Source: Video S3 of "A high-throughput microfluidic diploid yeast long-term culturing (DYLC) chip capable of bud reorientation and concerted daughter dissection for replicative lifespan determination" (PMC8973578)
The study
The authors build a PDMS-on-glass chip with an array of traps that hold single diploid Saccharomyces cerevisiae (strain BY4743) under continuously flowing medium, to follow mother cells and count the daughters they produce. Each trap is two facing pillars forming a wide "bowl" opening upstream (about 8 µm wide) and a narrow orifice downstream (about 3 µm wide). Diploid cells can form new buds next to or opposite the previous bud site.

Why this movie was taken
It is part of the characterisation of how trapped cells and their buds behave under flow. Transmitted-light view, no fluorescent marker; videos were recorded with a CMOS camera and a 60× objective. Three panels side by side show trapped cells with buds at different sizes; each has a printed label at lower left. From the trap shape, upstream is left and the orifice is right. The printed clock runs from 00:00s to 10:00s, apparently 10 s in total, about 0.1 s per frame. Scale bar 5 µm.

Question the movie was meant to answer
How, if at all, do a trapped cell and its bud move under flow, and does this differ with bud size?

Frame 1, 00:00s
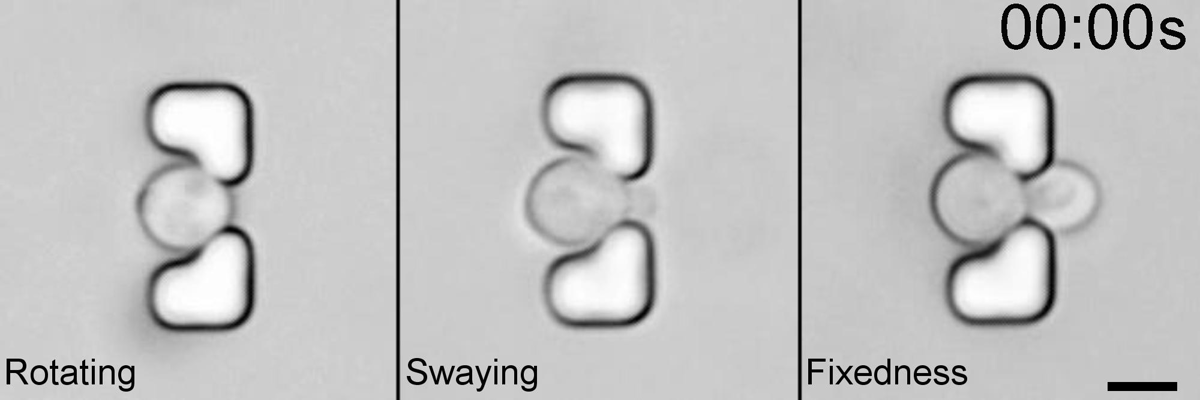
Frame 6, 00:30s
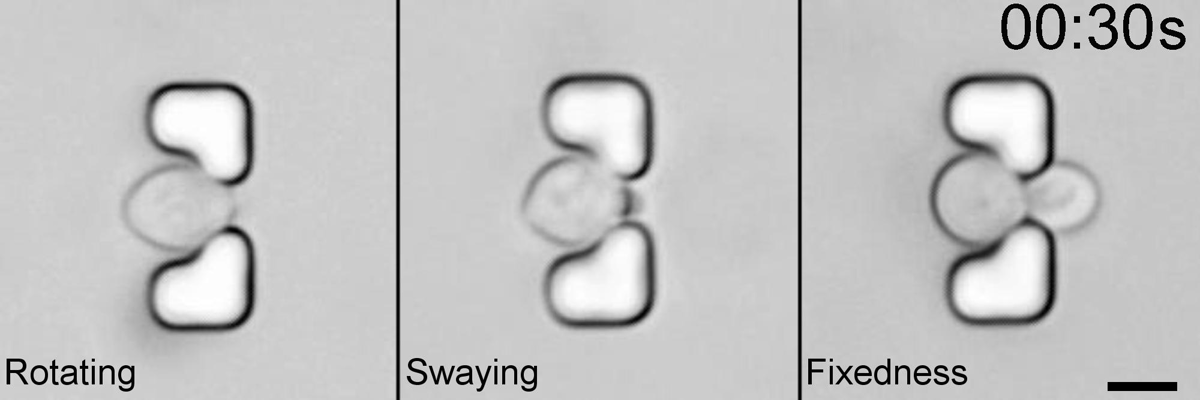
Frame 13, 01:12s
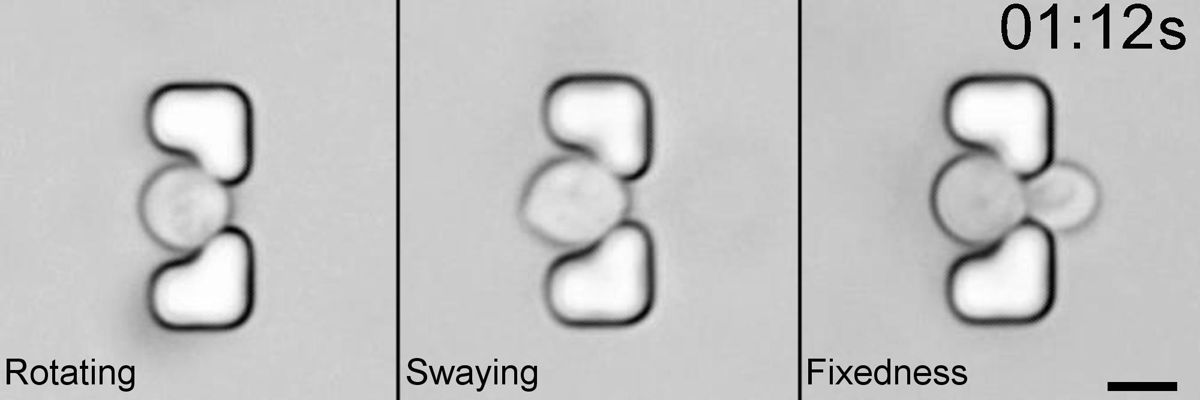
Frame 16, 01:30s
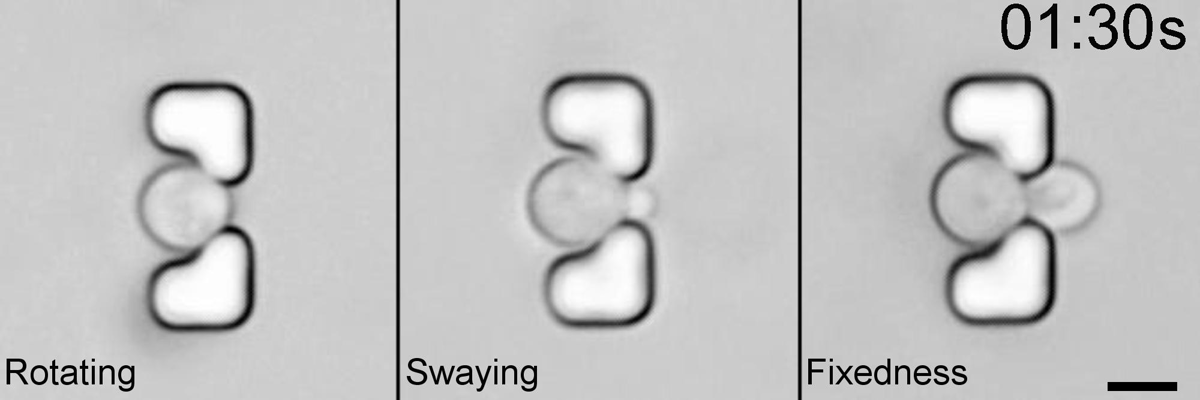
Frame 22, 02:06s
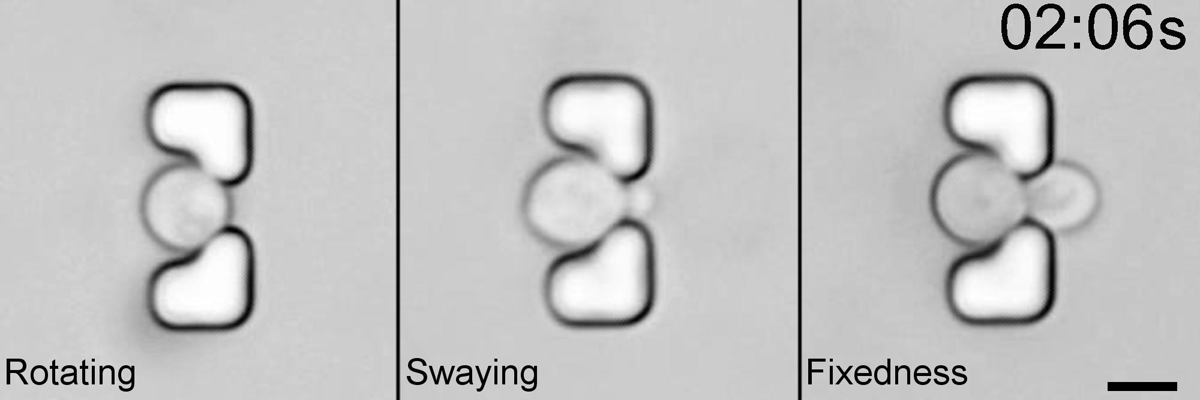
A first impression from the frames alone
A persistent, regular oscillation under nominally continuous flow. Seen: the small-budded mother repeats her poses for the whole movie without visible decay, with recurrences near 0.9 and 1.1 s that fit one steady aliased beat (about 4.5 or 5.5 cycles per second on the 0.1 s reading, or a faster rate). The large-budded cell shows no measurable motion. Known: at this scale viscosity dominates, so a displaced cell should not ring by inertia; motion must be driven continuously. Inference: either pump pulsation shakes the cell, or steady flow plus pillar contacts sustains a limit cycle. The drifting rate of the least-budded cell argues against one pump beat directly pacing both, but the panels may come from separate recordings.

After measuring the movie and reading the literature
Trapped yeast wobbles in a steady repeating loop
One yeast cell with a small bud, held in a tiny trap by flowing liquid, repeated the same looping wobble for a whole recording without dying down, and comparison with other trapped cells suggests, without proving, that pump pulses do not set the rhythm.

The cause of this motion cannot be tested with these files: there are no tracers, no change of flow and no second pump. What can be tested is the motion.

A yeast mother in a bowl-shaped trap would be expected to settle once flow has dragged her bud into the orifice. The S3 middle cell does not. Her images carry one sharp rate, 0.4505 cycle per frame or an alias, recurring at 9, 11 and 20 frames. One rate fits all 101 frames to within 0.1 cycle, with no loss of amplitude. The first reader's observation is confirmed, for one cell.

Ordering frames by phase reveals a single cycle in which the bud brightens, vanishes and returns dark while the mother goes from round to pointed. Equal-phase frames differ by about 2.6, compression noise, whereas frames over a fifth of a cycle apart differ by at least 10. The way out is not the way back: this is a loop.

The large-budded cell and all pillars are still, and a 0.02-pixel injected oscillation was detectable.

Across S3 and S4, 4 of 4 small-budded cells move and 3 of 3 larger-budded cells do not. Only 1 of the 4 keeps a steady rate. The S3 left cell drifts from about 0.31 to 0.5 cycle per frame; S4 top right sweeps from 0.45 to 0.07 and back. S4 top left stays at the noise floor for 2-3 s after losing its daughter, then grows into motion; its resting pose lies inside the later loop, so it was not a strobe illusion.

Drifting, individual rates and a delayed start argue against one pump beat pacing every cell, and favour cell, trap and flow together. That is inference. Against it: the panels were probably filmed separately, syringe pumps do fluctuate, the regular cell alone could be pump-locked, S4 top right is largely one-component and not shown to loop, and the S2 cell at low flow shows no clear motion. True frequency, direction, and spinning versus wobbling are hidden by aliasing.

The source paper already states rotating, swaying, then fixed, but gives no rate or mechanism; Fig. S1 shows static forces only. The same group mentions 'bud swing' as an impedance disturbance. What is left as new is modest: a measured undamped loop in one cell, with drifting rates and one delayed onset in others.

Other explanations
(1) Pump or vibration forcing sets the beat: about 25%. For: syringe pump; stepper fluctuation of syringe pumps at 5-25 uL/min is documented in PMC7231304; the one regular cell is very regular. Against: drifting rates in 2 cells, delayed onset in 1, pillars still. Not excluded for S3 middle on its own; the still wedged cells may simply be unable to respond; slow pump drift could modulate the rates.
(2) Continuous rotation seen stroboscopically and labelled swaying: not separable from the main account; steady flow would still drive it, but it needs no limit cycle.
(3) Stage shake, focus pumping, duplicated or looped frames: about 1%. Consecutive frames differ by 14.6-18.0, equal-phase frames differ by noise, pillars do not move.
(4) Inertial ringing: about 2%; it would decay. My estimate is about 26 mm/s mean speed from 10 uL/min through 800 x 8 um, cell Reynolds number about 0.1.
(5) Active cell movement: under 1% (established knowledge).
The remainder is unknown.

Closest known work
PMC8973578 (source, opened) is nearest: same cells, sway and its dependence on bud size stated qualitatively. Left as new: one cell's undamped regular cycle and non-retracing loop, drifting rates in two other cells, delayed onset in one.
PMC8579017 (same group, opened): bud rotation into the orifice by drag; impedance drift attributed to 'bud swing'; no periodic signal in the passages read.
PMC11657196 (opened, keyword passages): larger traps to permit cell rotation, citing the source; no oscillation found.
PMC5017491 (opened, keyword passages): flow-induced rotation of passing cells, not trapped self-paced motion.
PMC7822021 (opened, keyword search): no match for rotate, spin, oscillate, tumble, wobble.
PMC7231304 (opened): syringe-pump fluctuations; no cells.
Other hits were read only as titles and openings; the search covers only open papers, so classical hydrodynamics literature is under-sampled.

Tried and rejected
Duplicated or looped frames. Pillar or stage vibration (a weak 0.4505 line in one pillar window, a check, came with no measurable pillar displacement). Common forcing at 0.4505 in S3 right (0.193 against 0.204 control); S3 left does have excess there (1.62 against 0.93), which its own drifting line can explain but which does not exclude some shared component. Retracing rocking for S3 middle; not rejected for S4 top right. Strobe freezing as the cause of S4 top-left stillness. Consecutive-frame difference as an onset measure is confounded by aliasing and was replaced by windowed SD. Time base from S2 approach speed: about 80 um/s on the sixtieths reading, 1.4 um/s on a 1 s/frame reading, about 1300 um/s expected from the nominal flow; the short reading is nearer but neither matches. The windowed scan in a check used the wrong alias branch and is ignored (replaced by). A check failed.

